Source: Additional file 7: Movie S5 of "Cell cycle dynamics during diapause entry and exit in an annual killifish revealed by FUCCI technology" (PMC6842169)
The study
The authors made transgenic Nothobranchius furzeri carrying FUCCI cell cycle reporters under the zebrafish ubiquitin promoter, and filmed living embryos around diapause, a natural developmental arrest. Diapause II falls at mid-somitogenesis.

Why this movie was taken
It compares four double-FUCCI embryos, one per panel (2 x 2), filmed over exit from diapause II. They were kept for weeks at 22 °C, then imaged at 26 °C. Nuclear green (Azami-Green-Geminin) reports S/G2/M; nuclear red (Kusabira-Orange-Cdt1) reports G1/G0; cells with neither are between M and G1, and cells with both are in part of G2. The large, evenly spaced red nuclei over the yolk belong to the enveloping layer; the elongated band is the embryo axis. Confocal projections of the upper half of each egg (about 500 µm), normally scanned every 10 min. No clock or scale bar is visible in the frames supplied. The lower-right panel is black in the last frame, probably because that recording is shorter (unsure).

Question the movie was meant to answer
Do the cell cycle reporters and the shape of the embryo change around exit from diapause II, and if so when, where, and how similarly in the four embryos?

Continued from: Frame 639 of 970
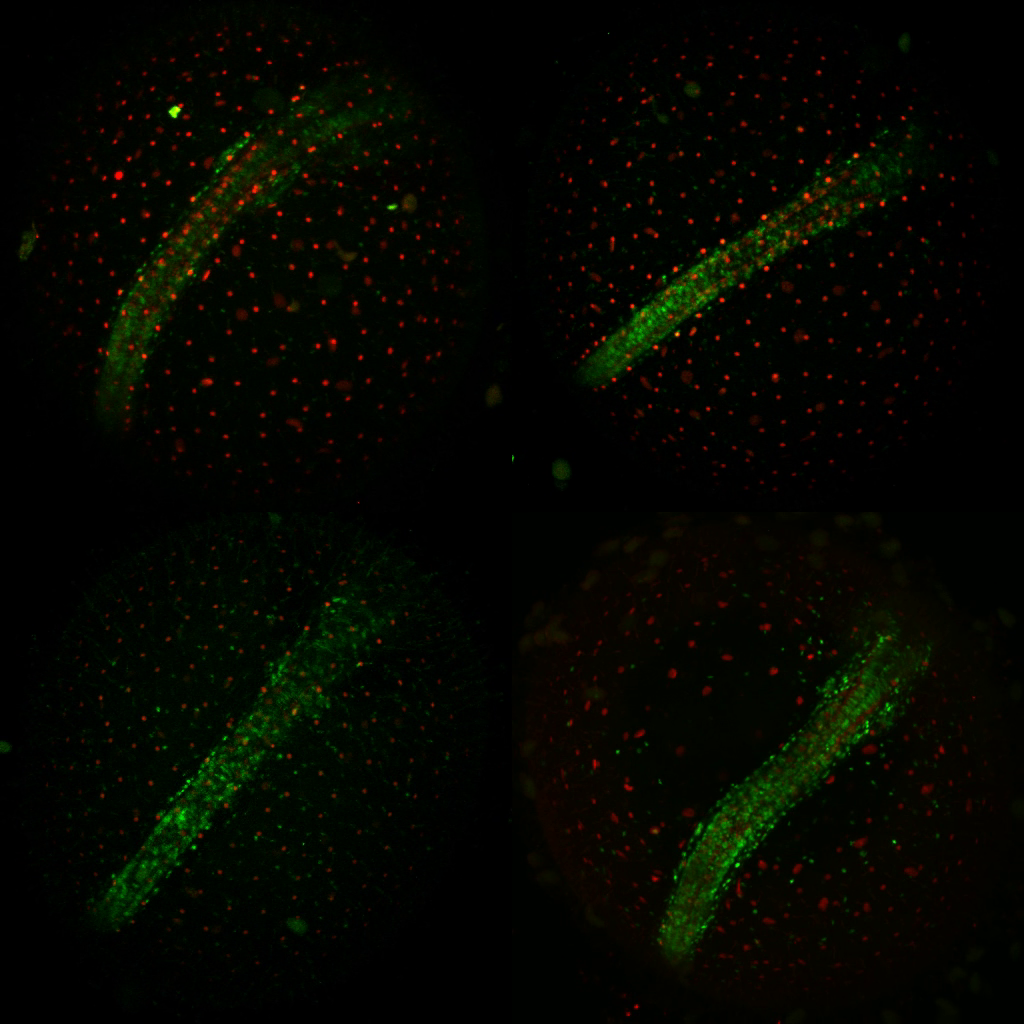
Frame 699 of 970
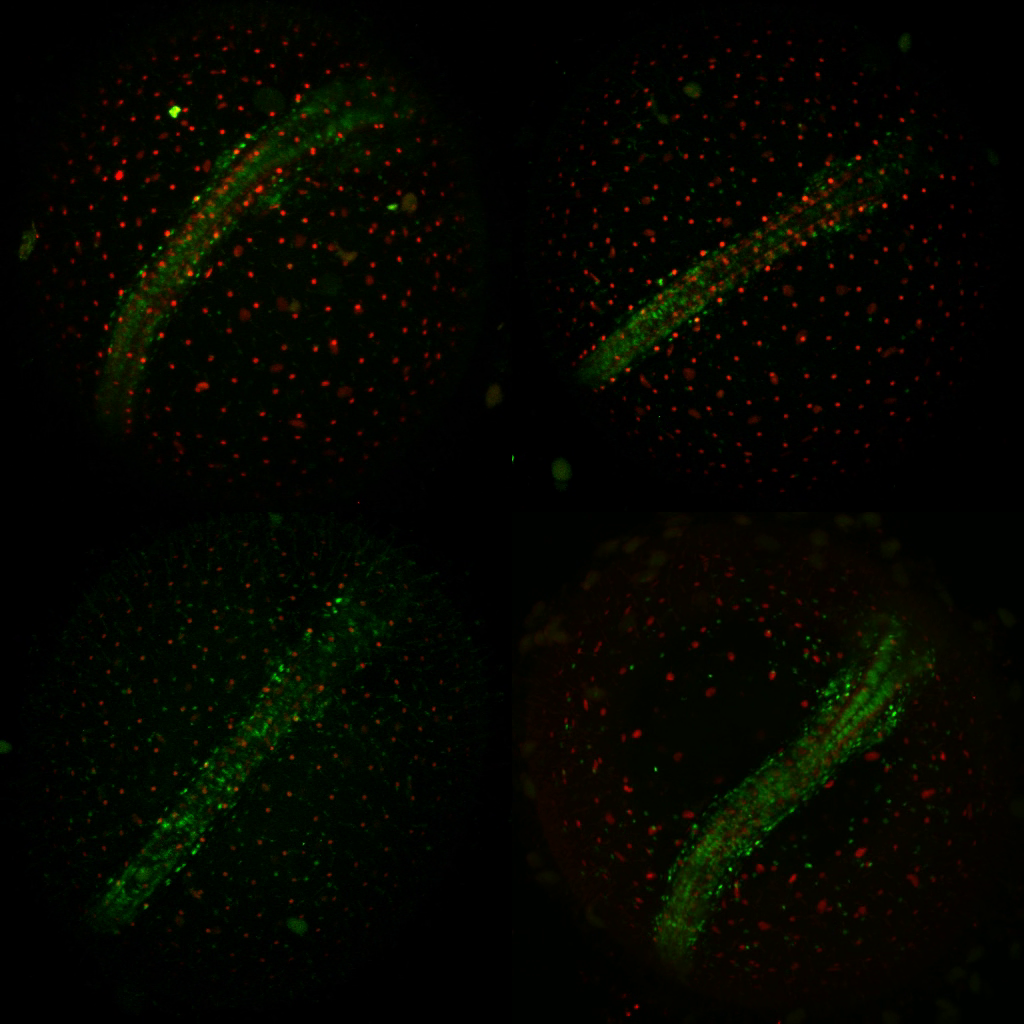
Geminin is returning to medial tissue in two embryos, so some cells there are probably entering S phase again: in the head and trunk of the upper-left embryo, and in the head and hindbrain region of the lower-right one. Over these 2.3 hours smooth lengthwise Geminin bands sharpen and brighten there, with a narrow Cdt1-rich line along each outer side. Probably the bands are the walls of the brain and anterior spinal cord, and the lines are cells held in G1/G0 at their margins. A second cycle would fit, as would late first entry or neural tissue thickening towards the objective. This recovery means the medial decline was not a lasting exit there, and progressive bleaching cannot be the whole story. Further back, the lower-right trunk is still dimming.

The upper-right embryo lags: Geminin falls steadily along its axis, Cdt1 lines emerge in its trunk, and its tail keeps most Geminin. The lower-left embryo also dims and turns patchier. More Geminin-positive nuclei lie over the yolk beside the lower-right head, again favouring dispersal, though paths are unresolved. Axis length barely changes.

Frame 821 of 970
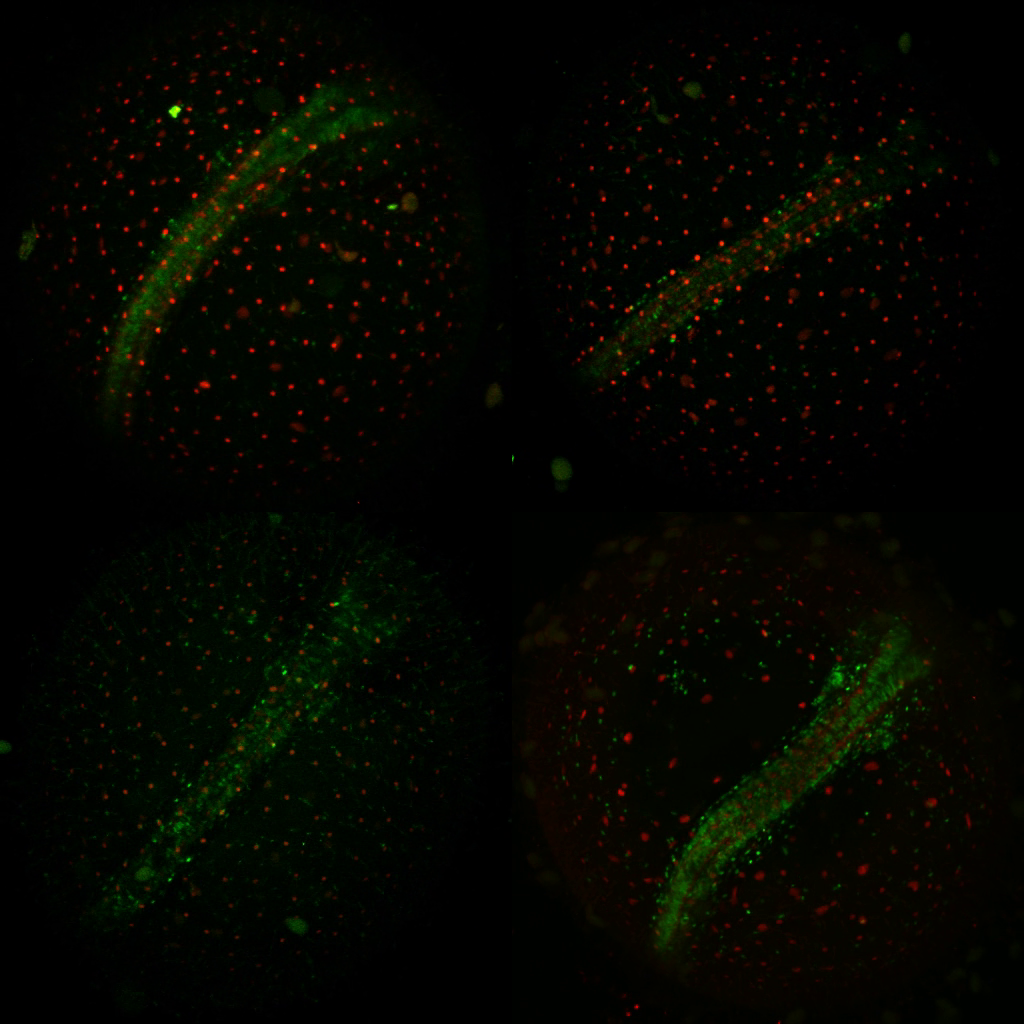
Neural tissue in the upper-left and lower-right embryos seems to be extending its second Geminin rise backward, again from head to tail. Over these 4.7 hours the upper-left embryo gains a smooth lengthwise Geminin band along its posterior trunk and tail, while separate flank nuclei become fewer. The lower-right embryo peaks first in its head and hindbrain, then more weakly in the posterior trunk and tail. A gradual, ordered return favours renewed S-phase entry, although thickening towards the objective could add signal.

The lower-right embryo is also changing shape. Geminin-rich swellings bulge out on both sides beside the hindbrain, near the front of the segmented trunk, perhaps ear rudiments or pectoral fin buds, and its tail end narrows into a Geminin-rich strip. Paired Cdt1-rich lines persist beside the neural tissue, with repeated Cdt1-rich patches next to them. More Geminin-positive nuclei lie far out over its yolk, strengthening dispersal. From about halfway to two-thirds through, a tight cluster of small ones assembles there within some 2 hours, which suits aggregation or switching-on of Geminin better than division alone.

The two later embryos keep losing Geminin, now even in their tails. Enveloping-layer nuclei retain Cdt1.

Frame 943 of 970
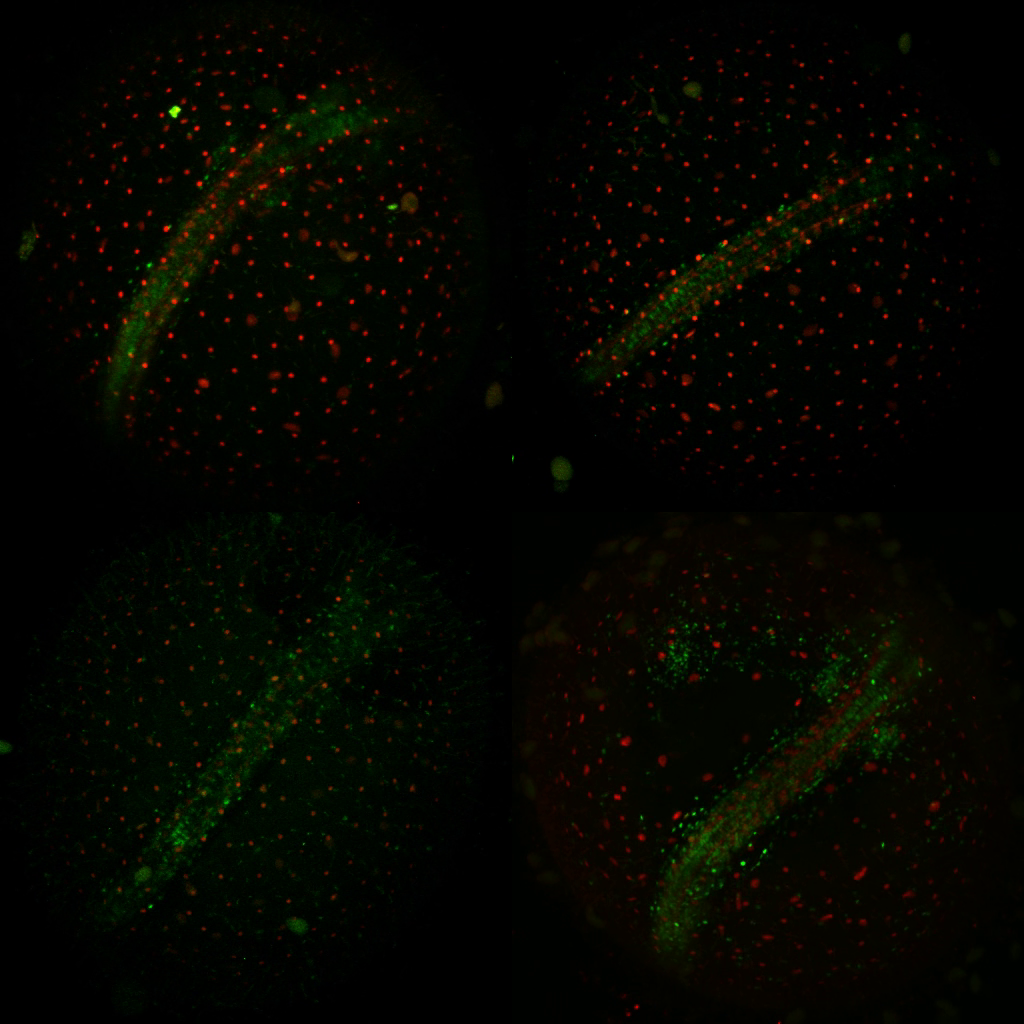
Cells in the anterior trunks of the upper-left and lower-right embryos lose Geminin again over these 4.7 hours, while a local population expands over the yolk. In the lower-right embryo, Geminin fades along the axis and the short, repeated Cdt1-rich patches beside the neural tissue stand out more sharply. Cdt1 itself hardly rises, and a Cdt1 pattern with similar spacing has marked this trunk since the early frames, so the patches are probably somites with muscle precursors that stay in G1/G0, now unmasked and reshaped rather than newly leaving the cycle. Its tail end broadens and dims, so the narrowing I noted did not last.

The small cluster over its yolk grows into a dense field of Geminin-positive nuclei, roughly tripling in count. Division alone would need every cell to divide about every 3 hours, so recruitment of migrating cells, or cells already there switching on Geminin, probably contributes; blood or vascular precursors are one guess.

The upper-left embryo loses Geminin in its anterior trunk but keeps it posteriorly, repeating the head-to-tail order. The upper-right embryo gains a smoother Geminin band between Cdt1 lines in its posterior trunk, probably starting its own delayed second rise. Axes barely lengthen, and enveloping-layer nuclei retain Cdt1.

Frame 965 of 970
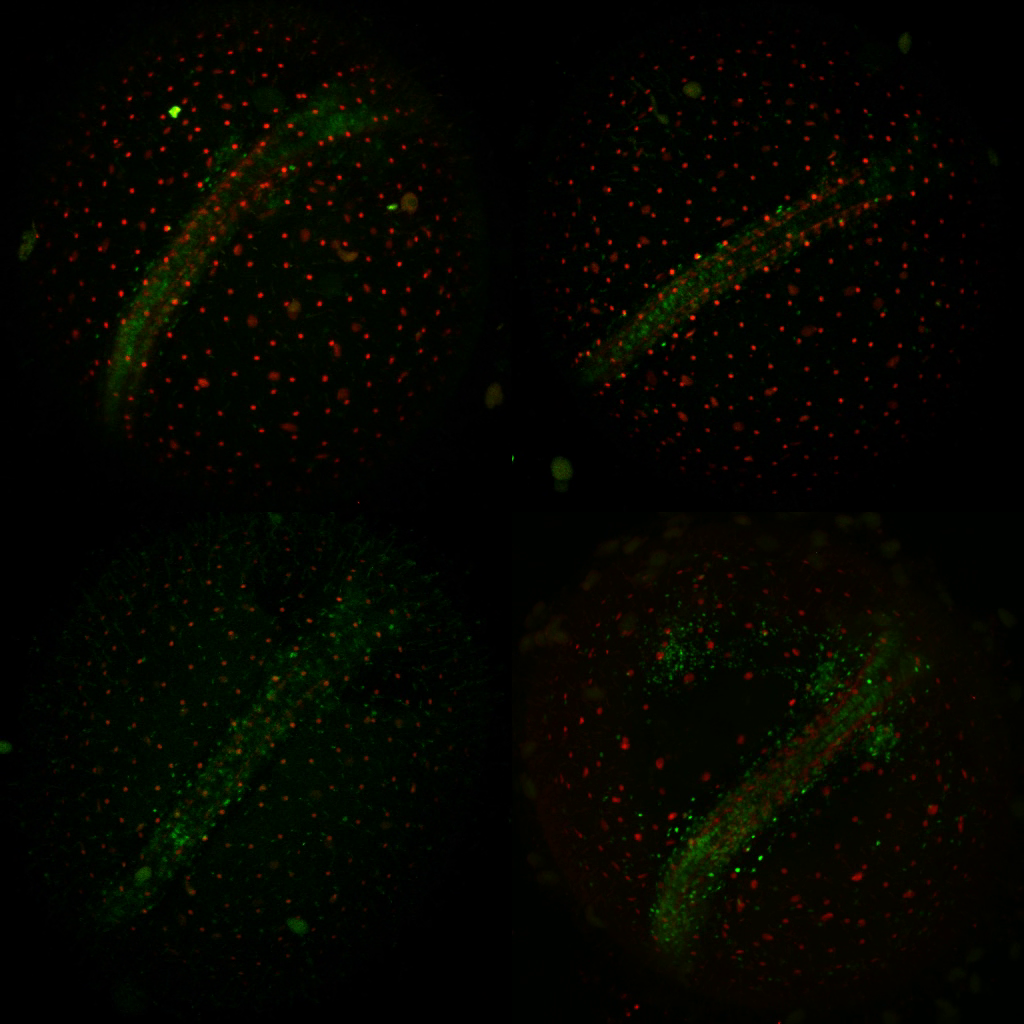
The embryos largely hold their positions in the cycle over these 50 minutes, so this adds little beyond the slow trends already described. In the lower-right embryo, Cdt1 persists in short, repeated patches and in lines on either side of the neural tissue, while a smooth Geminin band continues between them in the anterior trunk. Such stability suits a lasting tissue difference, with possible somite cells in G1/G0 beside still-cycling neural tissue, better than a brief phase shift. The trunk's apparent width varies between scans without a trend, so I would not call it growth.

Over the yolk, the Geminin-rich field and the swellings beside the hindbrain keep roughly their size. Less than an hour is too short to tell a pause in the field's expansion from counting error, and it cannot separate proliferation from recruitment.

The upper-left embryo may lose slightly more Geminin in its trunk, and the two later embryos barely change. The axes do not lengthen, and enveloping-layer nuclei retain Cdt1.

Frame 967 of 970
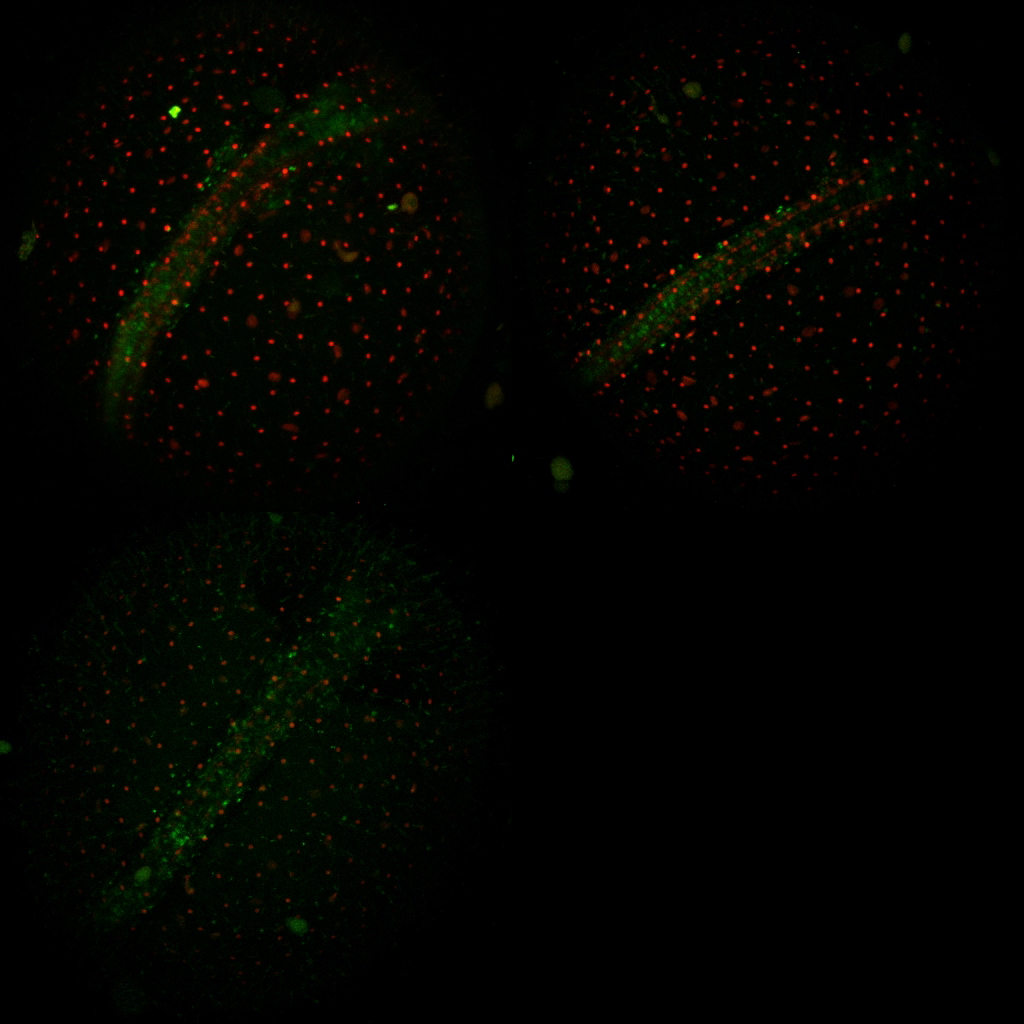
The three embryos still visible hold their cell-cycle states, as expected over about 5 minutes, less than one scan interval and short beside the hours over which Geminin has risen and fallen. The upper-left axis keeps Geminin at both ends with Cdt1 along its trunk, the upper-right keeps its Geminin band between Cdt1 lines, and the lower-left stays patchy, with scattered Geminin-positive nuclei. Enveloping-layer nuclei retain Cdt1 in the same places, and no axis lengthens.

The lower-right embryo drops out entirely: both reporters and the background vanish together, so its recording has probably ended, and this says nothing about cell death or reporter destruction. It was last seen with Geminin-positive neural bands, Cdt1-rich patches beside them and a Geminin-rich field over the yolk. Whether that field grew by division or recruitment, and whether this axis later lengthened, therefore remain open.

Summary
FUCCI reports phase because Cdt1 is destroyed as S phase begins and Geminin at the end of mitosis. A clocked companion recording of the lower-right embryo gives about 2.3 minutes per frame, so the movie spans about 37 h; the other panels refresh at the same rate. Three axes begin Cdt1-dominated, as expected of the G1 arrest reported for diapause II (PMC12268015). The lower-right one already holds about fifty Geminin-positive nuclei, which dim without becoming fewer. Geminin rises clearly in the upper-left axis at about 6 h and in the other three at about 8–9 h. It peaks in the anterior trunk at about 14 h in the upper-left embryo and 17 h in the others, and in the tails at about 19–23 h, in line with the 15–18 h burst described for release from diapause (PMC7739477). It then declines, anterior first, probably through unsynchronised mitoses, though Cdt1 does not visibly replace it. From about 25–27 h it partly recovers in medial, probably neural, tissue of the upper-left and lower-right embryos, suggesting renewed S-phase entry. Paired Cdt1 lines flank that tissue, and repeated Cdt1 patches, possibly somites, sharpen beside it in the lower-right trunk, where a Cdt1 pattern of similar spacing is visible from early on. The enveloping layer keeps Cdt1 throughout, so re-entry is tissue-specific.

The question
Partly answered. Reporters clearly change from Cdt1 to Geminin in all four axes (frames 1, 245 and 353), along a similar course, with the upper-left about 2–3 h ahead and the other three starting close together. Within each embryo the tail reaches half its rise about 3–4 h after the anterior trunk; the upper-right posterior trunk is still Cdt1-rich at 353 and Geminin-positive by 521. Shape changes less: axis length barely alters within the imaged upper half. In the lower-right embryo the Geminin-labelled posterior band broadens by 521–639, but the Cdt1-labelled mid-trunk does not, so newly labelled flank cells probably account for much of it; the other embryos show no comparable widening. That embryo later forms swellings beside the hindbrain (821). Reporter change therefore precedes obvious growth. Diapause exit has no independent marker, divisions are unresolved, and the lower-right recording ends by 967, so strong elongation is not shown.

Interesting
1. Geminin rises and falls anterior-first, then partly returns (frames 353, 547, 699, 821). A head-biased cue, or tissue-specific cycle lengths, could cause this. I am confident of the order and less sure of a second cycle. EdU pulses, phospho-histone H3 staining and single-nucleus tracking would test it.

2. Geminin-positive nuclei over the lower-right yolk increase from about ten to well over a hundred (frames 245, 639, 943), and a cluster that assembles at about 29–31 h roughly triples by 36 h (801, 821, 943). They could be neural crest, blood or vascular precursors. The speed suggests that recruitment or switching-on of Geminin adds to any division; identity is a guess. Photoconversion with sox10 or gata1 markers would separate migration from local division.

3. Larger, irregular Cdt1-positive bodies become more evident among the enveloping-layer nuclei (frames 123, 521, 639). They might be yolk syncytial nuclei, enlarged or dying cells, or autofluorescent material. I am unsure. DNA and membrane labels, depth-resolved imaging and non-transgenic controls would distinguish these.

